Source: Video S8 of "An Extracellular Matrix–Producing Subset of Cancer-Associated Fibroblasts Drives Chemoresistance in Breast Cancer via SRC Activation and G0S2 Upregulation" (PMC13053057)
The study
The authors culture human triple-negative breast cancer cell lines, alone or with primary fibroblasts from patients' breast tumors (ECM-myCAFs, extracellular matrix-producing myofibroblastic cells), in 3D collagen gels inside microfluidic tumor-on-chip devices. They film the cells with or without chemotherapy and ask whether the fibroblasts affect what happens to the cancer cells.

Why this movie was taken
It is the untreated co-culture condition for the second cell line, MDA-MB-436; companion movies show the line alone or with drug. One panel: transmitted light (grey) overlaid with fluorescence. Cancer cells were prestained with CellTrace Yellow (red); ECM-myCAFs are unstained. Green is a caspase-3/7 reporter marking apoptotic cells. About 3.5 cancer cells were loaded per fibroblast. 5× objective. Stated length 72 h; 73 frames, so probably about 1 h per frame (the methods give acquisition every 30 min). No clock is printed. Scale bar 100 µm.

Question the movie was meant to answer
Without drug, how do the cancer cells and fibroblasts behave together over three days, and how many cells become apoptotic, and when?

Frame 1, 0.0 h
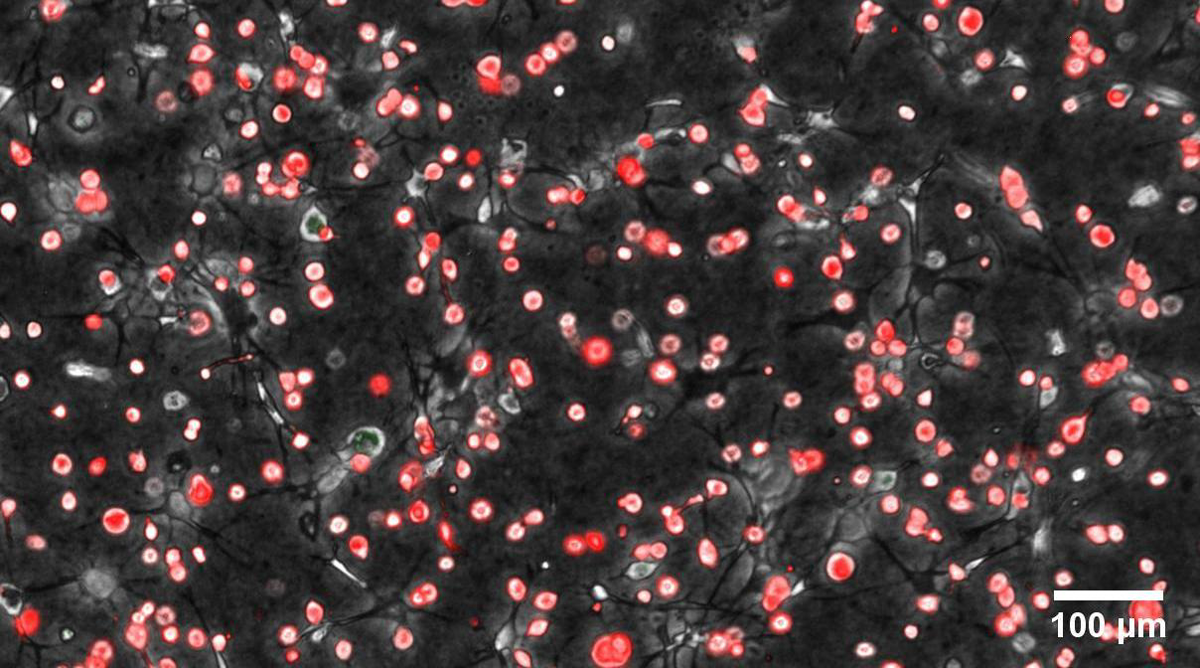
MDA-MB-436 cancer cells share a three-dimensional collagen gel with ECM-myCAFs, contractile fibroblasts that in tumors deposit and remodel matrix. The fibroblasts can grip and pull collagen fibers, touch cancer cells directly and secrete matrix or survival factors, so they could shelter, move or harm their neighbors. With no drug present, the culture shows baseline death and behavior, against which chemotherapy can be judged. CellTrace binds covalently to cell proteins and is halved at each division, so it marks cancer cells but should fade as they proliferate. The caspase-3/7 reporter lights up once executioner caspases are active.

At the start, the cancer cells are mostly round, single or in small groups, and only a few are drawn out into spindles, so most have not yet polarized in the matrix. Some are much larger than the rest, perhaps polyploid or close to division. The unstained fibroblasts have already spread, sending long, branched processes between cancer cells, and many cancer cells sit against them. Almost no cancer cell reports caspase activity. The two clear, weak caspase signals lie inside large, CellTrace-negative cells, probably fibroblasts, each touching a stained cell; they could be dying fibroblasts, engulfed apoptotic material or autofluorescence.

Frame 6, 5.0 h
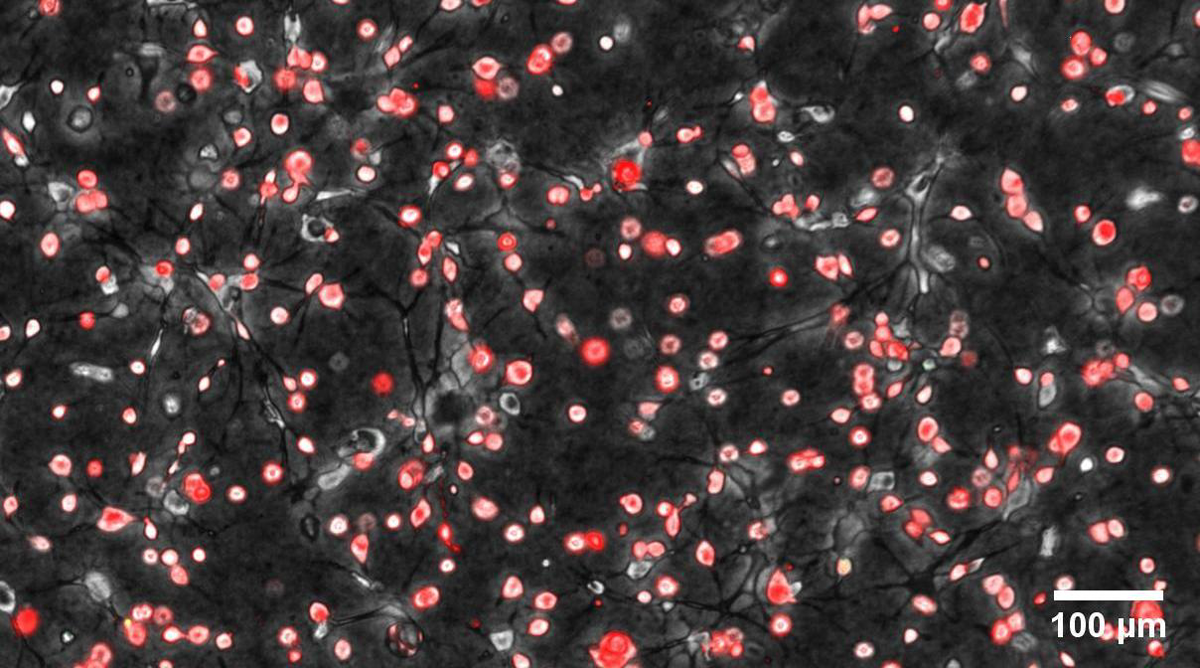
The cancer cells are polarizing and starting to move through a culture the fibroblasts are still remodeling. Many round cells become teardrop or spindle shaped. Left of center, one stretches out of a small cluster by 3 h, then slides along a fibroblast process toward the fibroblast's body, so the process, or collagen aligned along it, probably serves as a track. The ECM-myCAFs keep extending and rearranging their long branches.

Apoptosis remains rare. Between 4 and 5 h, one very large, round cancer cell at lower right collapses into a small body positive for both CellTrace and the caspase reporter: abrupt shrinkage with caspase activation suggests apoptosis, perhaps of a polyploid cell or one that failed mitosis. At lower left, a small stained body pressed against a larger cancer cell shrinks to a caspase-positive speck at 4 h, probably a second death; its larger neighbor stays unlit. An unstained body gives a signal from 3 h that soon weakens. Both initial weak signals fade by about 3 h while their cells persist, so they were probably not fibroblasts newly entering apoptosis.

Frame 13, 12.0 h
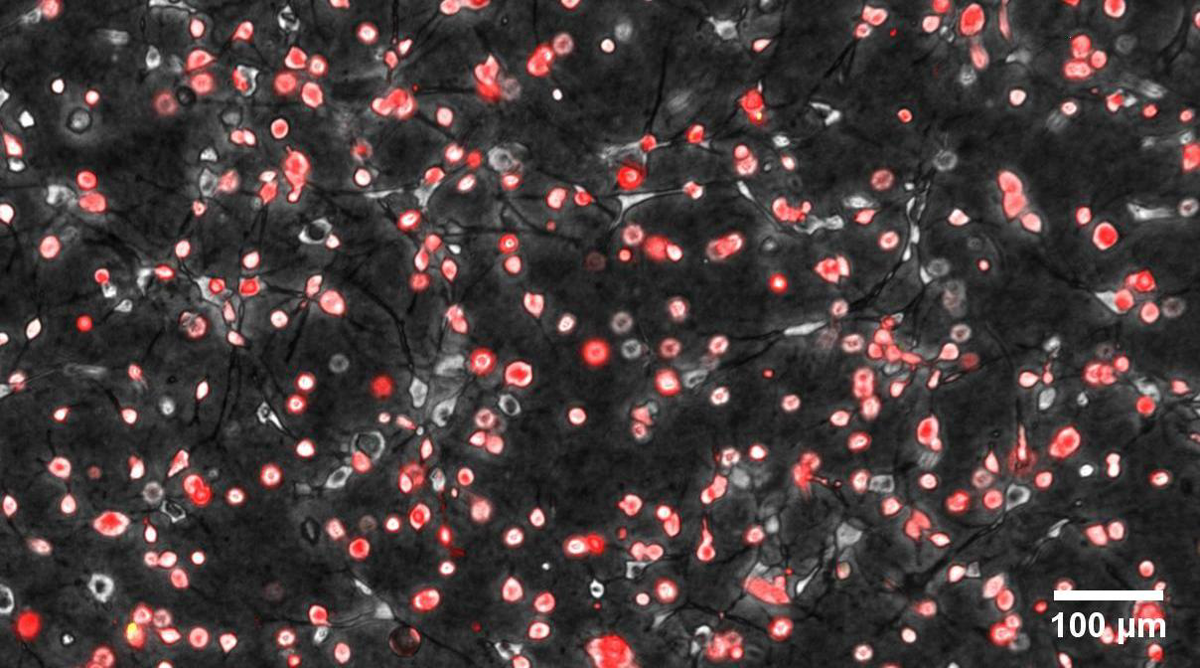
The ECM-myCAFs are now reshaping faster than most cancer cells travel. A broad, flattened fibroblast region left of center draws in to compact bodies by about 10 h, while a slender fibroblast to its upper left glides toward neighboring cancer cells and stretches out again. Cycles of extension and retraction probably pull on the collagen, though the gel fibers are not resolved.

Many cancer cells stay near where they were, but a spindle-shaped one at left travels roughly 70 µm along a fibroblast process by 10 h, then stops near other cells at its branch point. This second example strengthens the track idea. At lower right, a large cancer cell flattens against fibroblasts. Two single cancer cells appear as close pairs by 12 h, possibly divisions.

Apoptosis stays rare: the caspase signal at lower left strengthens, and a small one appears beside a cancer cell at upper center near 11 h. The collapsed cell's signal has faded, so counting only currently lit cells would underestimate cumulative death.

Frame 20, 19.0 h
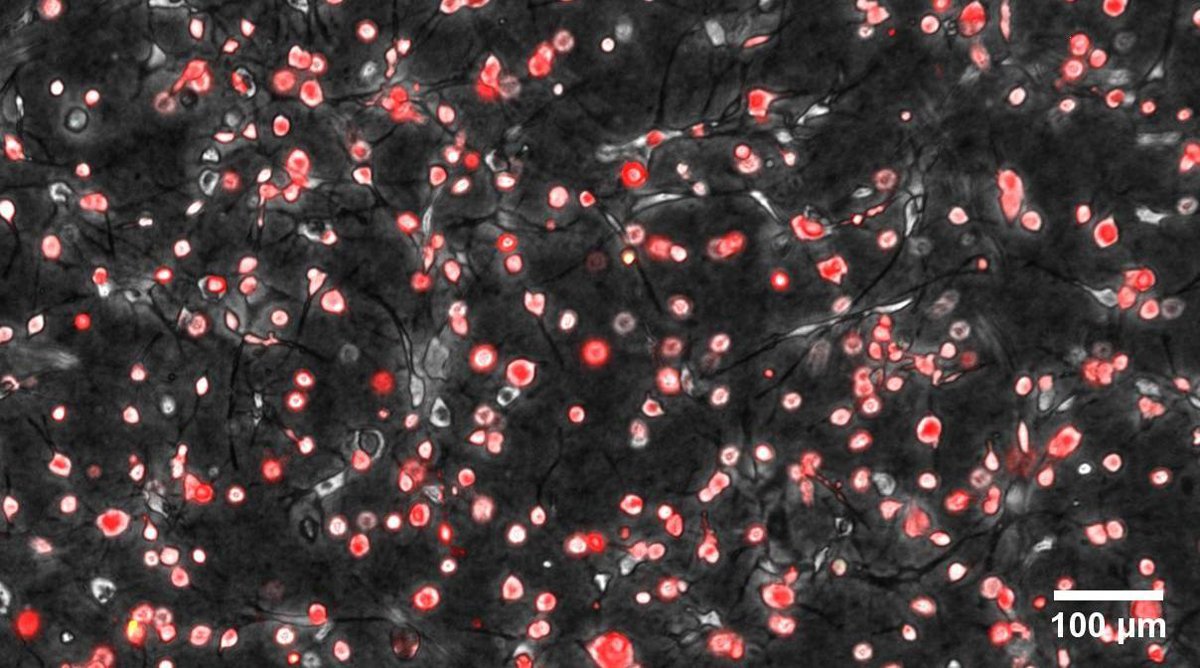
The ECM-myCAFs keep re-routing their network, and some nearby cancer cells change shape along with it. Right of center, one fibroblast region lengthens into a strand along an existing process, while to its upper left another stretches into a long arc. A teardrop-shaped cancer cell between them rounds up by 14 h, then from 18 h draws out into a thin, beaded form about 50 µm long toward a fibroblast branch. It may be squeezing along that track, though rounding followed by elongation could also be a division. The large cancer cell flattened at lower right stays spread through 15 h, draws in from 16 h and is round by 18–19 h as neighboring fibroblasts rearrange, so its spreading was reversible and perhaps depended on contact.

A small round cancer cell near the center becomes caspase-positive by 13–14 h and is still lit at 19 h: probably a new, isolated apoptosis away from large fibroblast bodies. Left of center, a small cancer cell in a cluster lights only at 14–15 h and its stained body persists, so this brief signal is not clearly a death. The lower-left signal stays bright against its larger stained neighbor, which survives; that neighbor may be holding or engulfing the remnant. The upper-center caspase signal fades while its neighboring cancer cell survives, so it may have marked debris. Near the arc, one cancer cell becomes two bodies by 16 h, a possible division.

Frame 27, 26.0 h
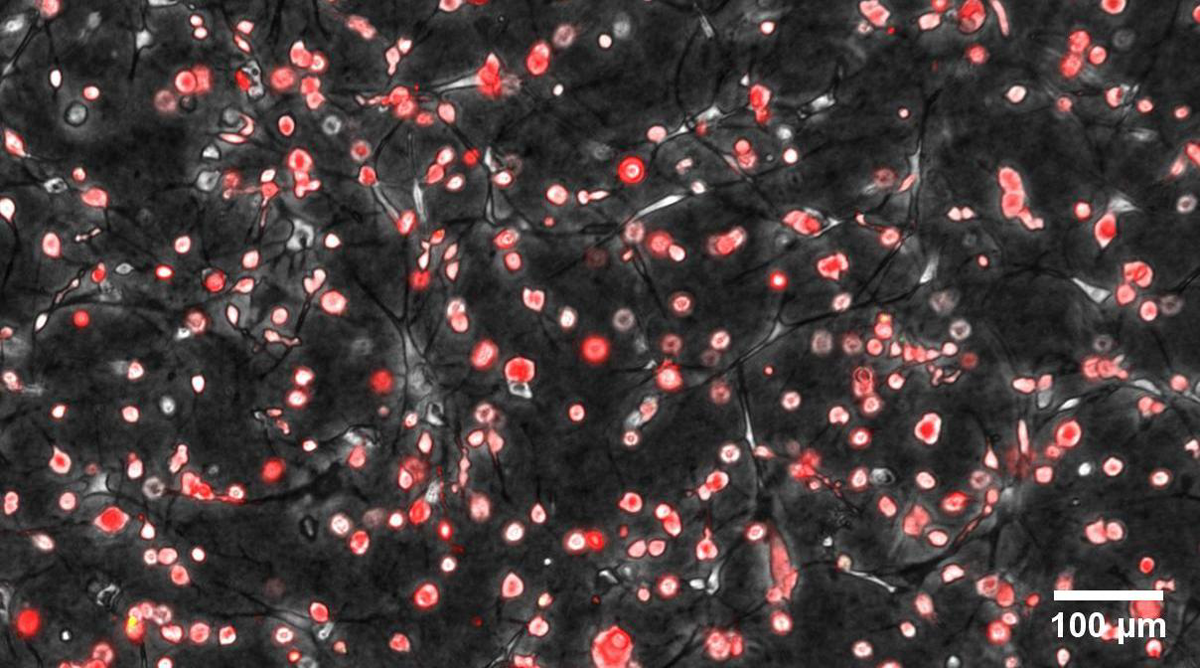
The ECM-myCAFs are linking into longer strands, and cancer cells beside those strands change shape. Left of center, a broad fibroblast region narrows into a Y-shaped strand. Right of center, another fibroblast redirects its arm downward from 21–22 h, toward the large lower-right cancer cell that had rounded up by 19 h. Between 22 and 24 h that cell stretches into a spindle, 60–70 µm long by 26 h. Its second elongation near fibroblasts strengthens the idea that contact or pulled collagen guides its spreading, although it could repolarize on its own. To its upper right, clustered cancer cells settle into a row, perhaps aligned by matrix tension as the neighboring strand shifts. Most other cancer cells barely move.

Two cancer cells die in close succession in the lower part of the culture, well apart from each other. One, at lower center, shrinks abruptly and becomes caspase-positive between 20 and 21 h; the other, farther left, does the same between 21 and 22 h but keeps only a faint rim of signal afterward. Sudden shrinkage with caspase activation fits apoptosis, and separate sites argue against spread from one dying cell to the next. A signal appears above the row from about 24 h, the lower-left one stays bright, and the central one is gone by 21 h, so death remains sporadic. A cancer cell at upper right becomes a close pair, possibly a division.

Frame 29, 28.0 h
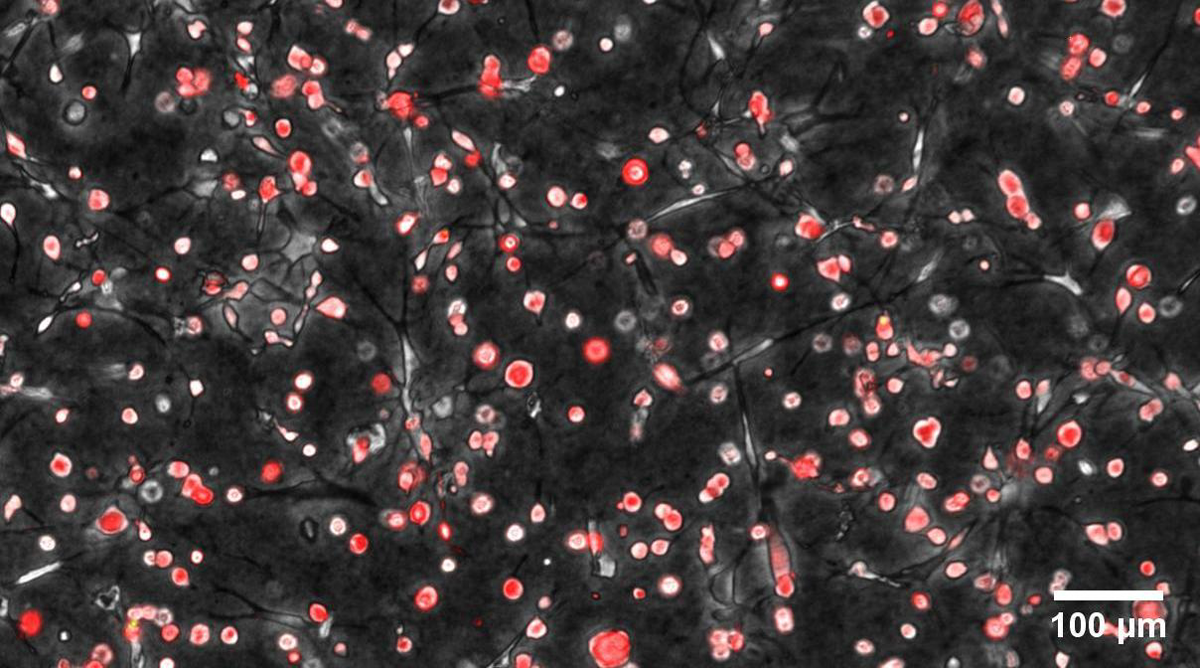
The ECM-myCAFs move between spreading and condensing, and cancer cells touching them often reshape along with them. Left of center, one fibroblast flattens into a broad, star-shaped sheet by 28 h. Beside it, a round cancer cell draws out into a teardrop pointing toward the sheet, and a heart-shaped one stretches into a thin, beaded form along a process. Pulled collagen or direct contact could give these cells a direction, though the fibers are not resolved. Meanwhile, the body in the stem of the Y-shaped strand narrows to a slender spindle. At upper center, a cancer cell extends a thin protrusion along a fibroblast process by 27 h, and its body follows for about 30 µm, which supports the track idea. The large lower-right cell stays elongated.

The speed of these changes is uncertain. From 26 to 27 h the whole culture changes about as much as it usually does in six hours, and CellTrace dims by about a fifth, so recording was probably interrupted; the dye loss is too sudden and widespread to be division.

Apoptosis remains sporadic. The caspase signal above the row brightens and persists, making early apoptosis there more likely, while its larger stained neighbor stays unlit. The lower-center signal is no longer evident and the long-lived lower-left one weakens by 28 h; with the reporter background also dropping here, their timing is less certain.

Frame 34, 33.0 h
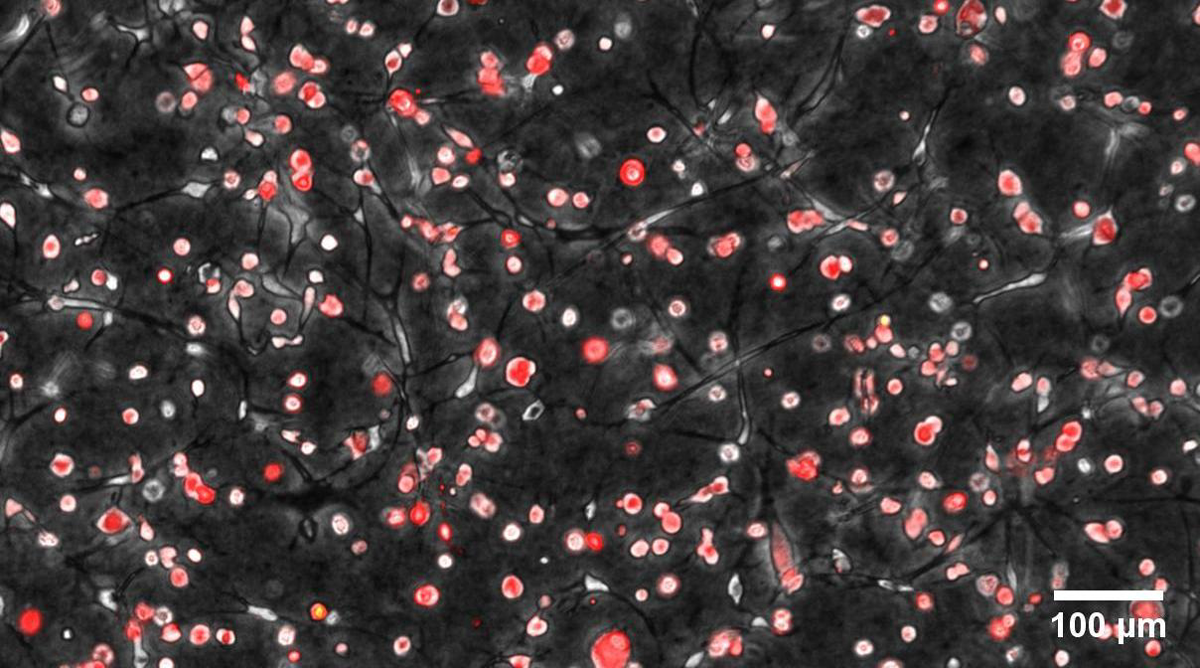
The ECM-myCAFs keep relocating, and where one arrives, cancer cells can reorganize. Left of center, a slender fibroblast glides down toward a loose group of cancer cells; between 29 and 30 h they draw together and stretch into a chain beside its processes. Traction through collagen or direct contact could do this. The culture as a whole also changes unusually much in this step, so the rearrangement may have taken longer than an hour. The star-shaped sheet narrows by 33 h, so that spreading was temporary, while a rounded fibroblast nearby becomes club-shaped and reaches a cancer cell. At right, another glides roughly 40 µm.

The fibroblast above the large lower-right cancer cell pulls its body back, yet that cell stays elongated: close contact with the body may not be needed to maintain its shape, though a thin process could remain.

At lower left, a teardrop-shaped cancer cell beside an unstained cell becomes rounder and clearly caspase-positive between 32 and 33 h, probably a new apoptosis. Farther left, the older signal held against a surviving cancer cell is gone by 29 h after about a day lit, so a caspase signal can long outlast the death that produced it. The signal above the row becomes a compact round body on its unlit neighbor, consistent with a dying cell condensing. Death remains sporadic. A large cancer cell at right becomes a pair by 31–33 h, possibly by division.

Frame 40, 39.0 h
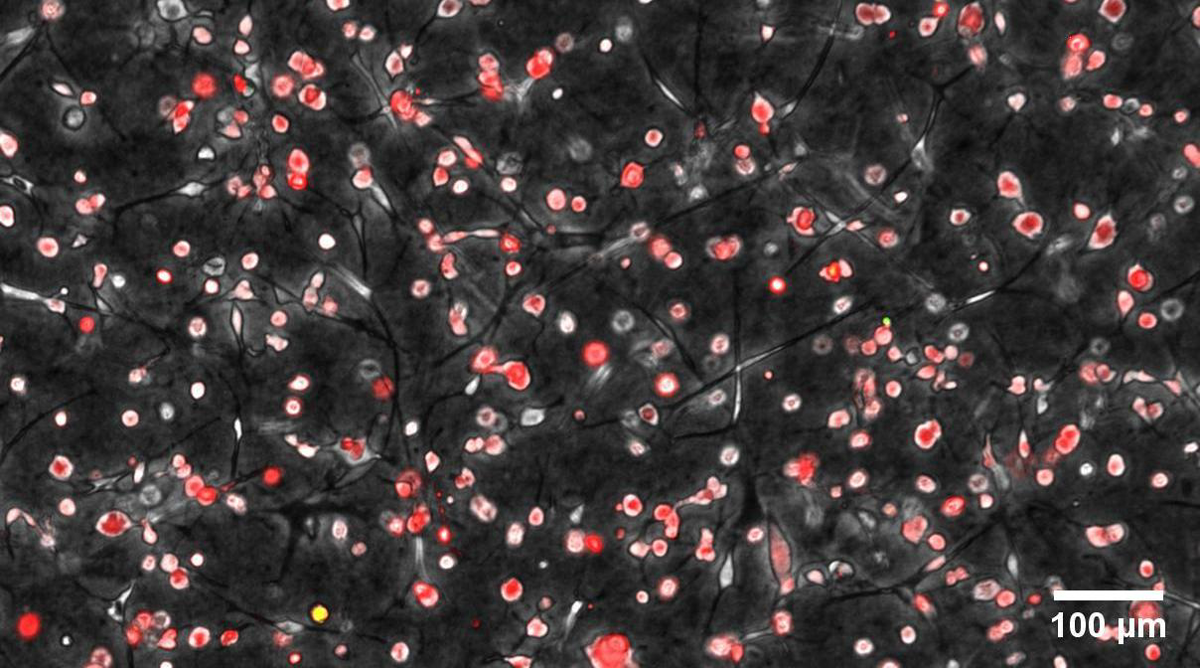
The ECM-myCAFs keep shuttling along their own network. Left of center, the spindle-shaped fibroblast body in the stem of the Y-shaped strand glides roughly 70–80 µm up and onto an oblique branch. The remnant of the star-shaped sheet draws back toward neighboring cancer cells by 36–37 h; those cells end up tightly gathered, perhaps pulled in by traction. Nearby, a cancer cell stretches along a fibroblast arc to about 50 µm by 39 h, another case of a process acting as a track. At lower right, a fibroblast region flattens beside the large elongated cancer cell, which keeps its shape.

Apoptosis remains scattered but includes new events. Left of center, a cancer cell already shrinking at 33 h lights up for caspase at 34 h and, smaller still, loses most signal by 35 h, probably a fast death with reporter leakage; hourly snapshots could therefore miss deaths. Signal for a single hour is not enough by itself, however: near the center, a large cancer cell glows only at 35 h and keeps its size and stain afterward, so it was probably not dying. Right of center, another cancer cell turns irregular by 38 h and is caspase-positive by 38–39 h, beside a stained neighbor that stays unlit. The lower-left dying cell stays compact and strongly positive. The body above the row has lost most CellTrace by 37 h but is still lit, perched on a living neighbor, as expected of an apoptotic remnant.

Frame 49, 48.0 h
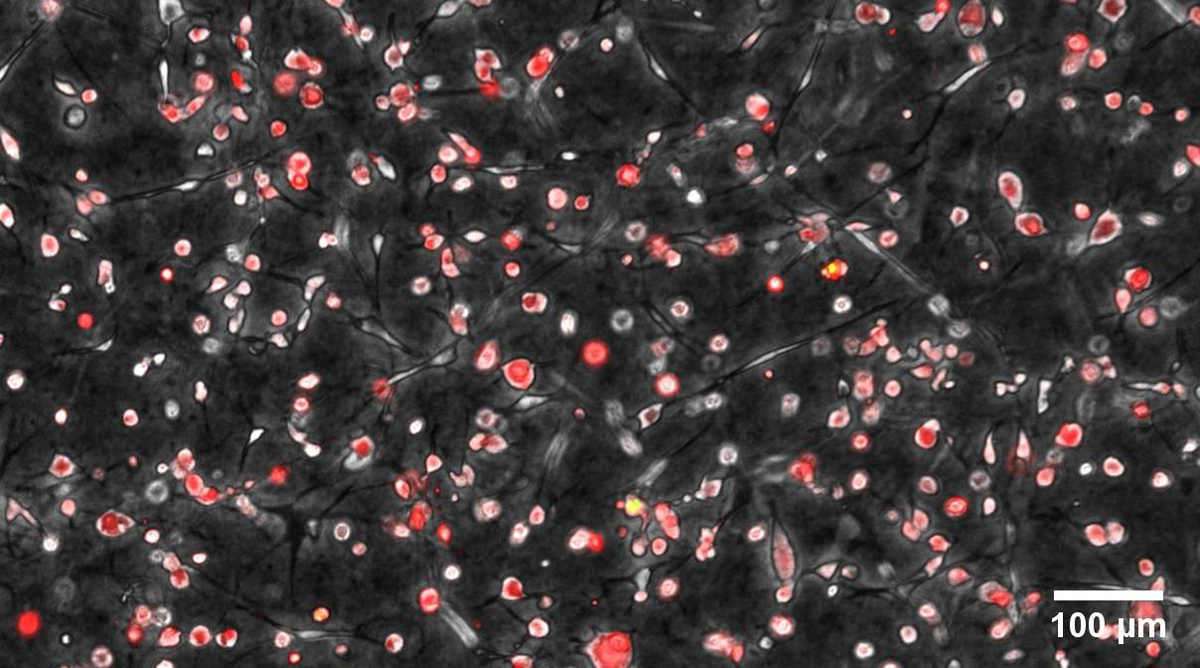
The ECM-myCAFs are replacing old routes with new ones, while apoptosis still strikes single cells. The long oblique strand at left and the vertical strand left of center largely disappear by 48 h, so earlier tracks were temporary. At upper right a slender fibroblast moves roughly 70 µm.

In a lower-central cluster, one cancer cell gives a clear apoptotic sequence: it contracts by 41 h, is caspase-positive by 42 h, brightly lit and round at 44–45 h, then irregular at 46–48 h, suggesting fragmentation. Its neighbors stay unlit, even in close contact. An unstained spindle, probably a fibroblast, approaches only after caspase activation, so contact with its body probably did not trigger this death. An elongated cancer cell in the same cluster separates and shortens by 44 h, perhaps as tension or adhesion changes.

At upper left, an unstained body pressed between a stained cell and a fibroblast is caspase-positive from 40 to about 44 h, so it could be a dying fibroblast, a cancer cell that lost its stain, or debris. The lower-left dying cell dims abruptly between 47 and 48 h after about 14 h lit, and the remnant above the row fades by about 45 h after roughly 20 h, whereas the one right of center persists; signal duration varies widely. The large lower-right cell remains elongated.

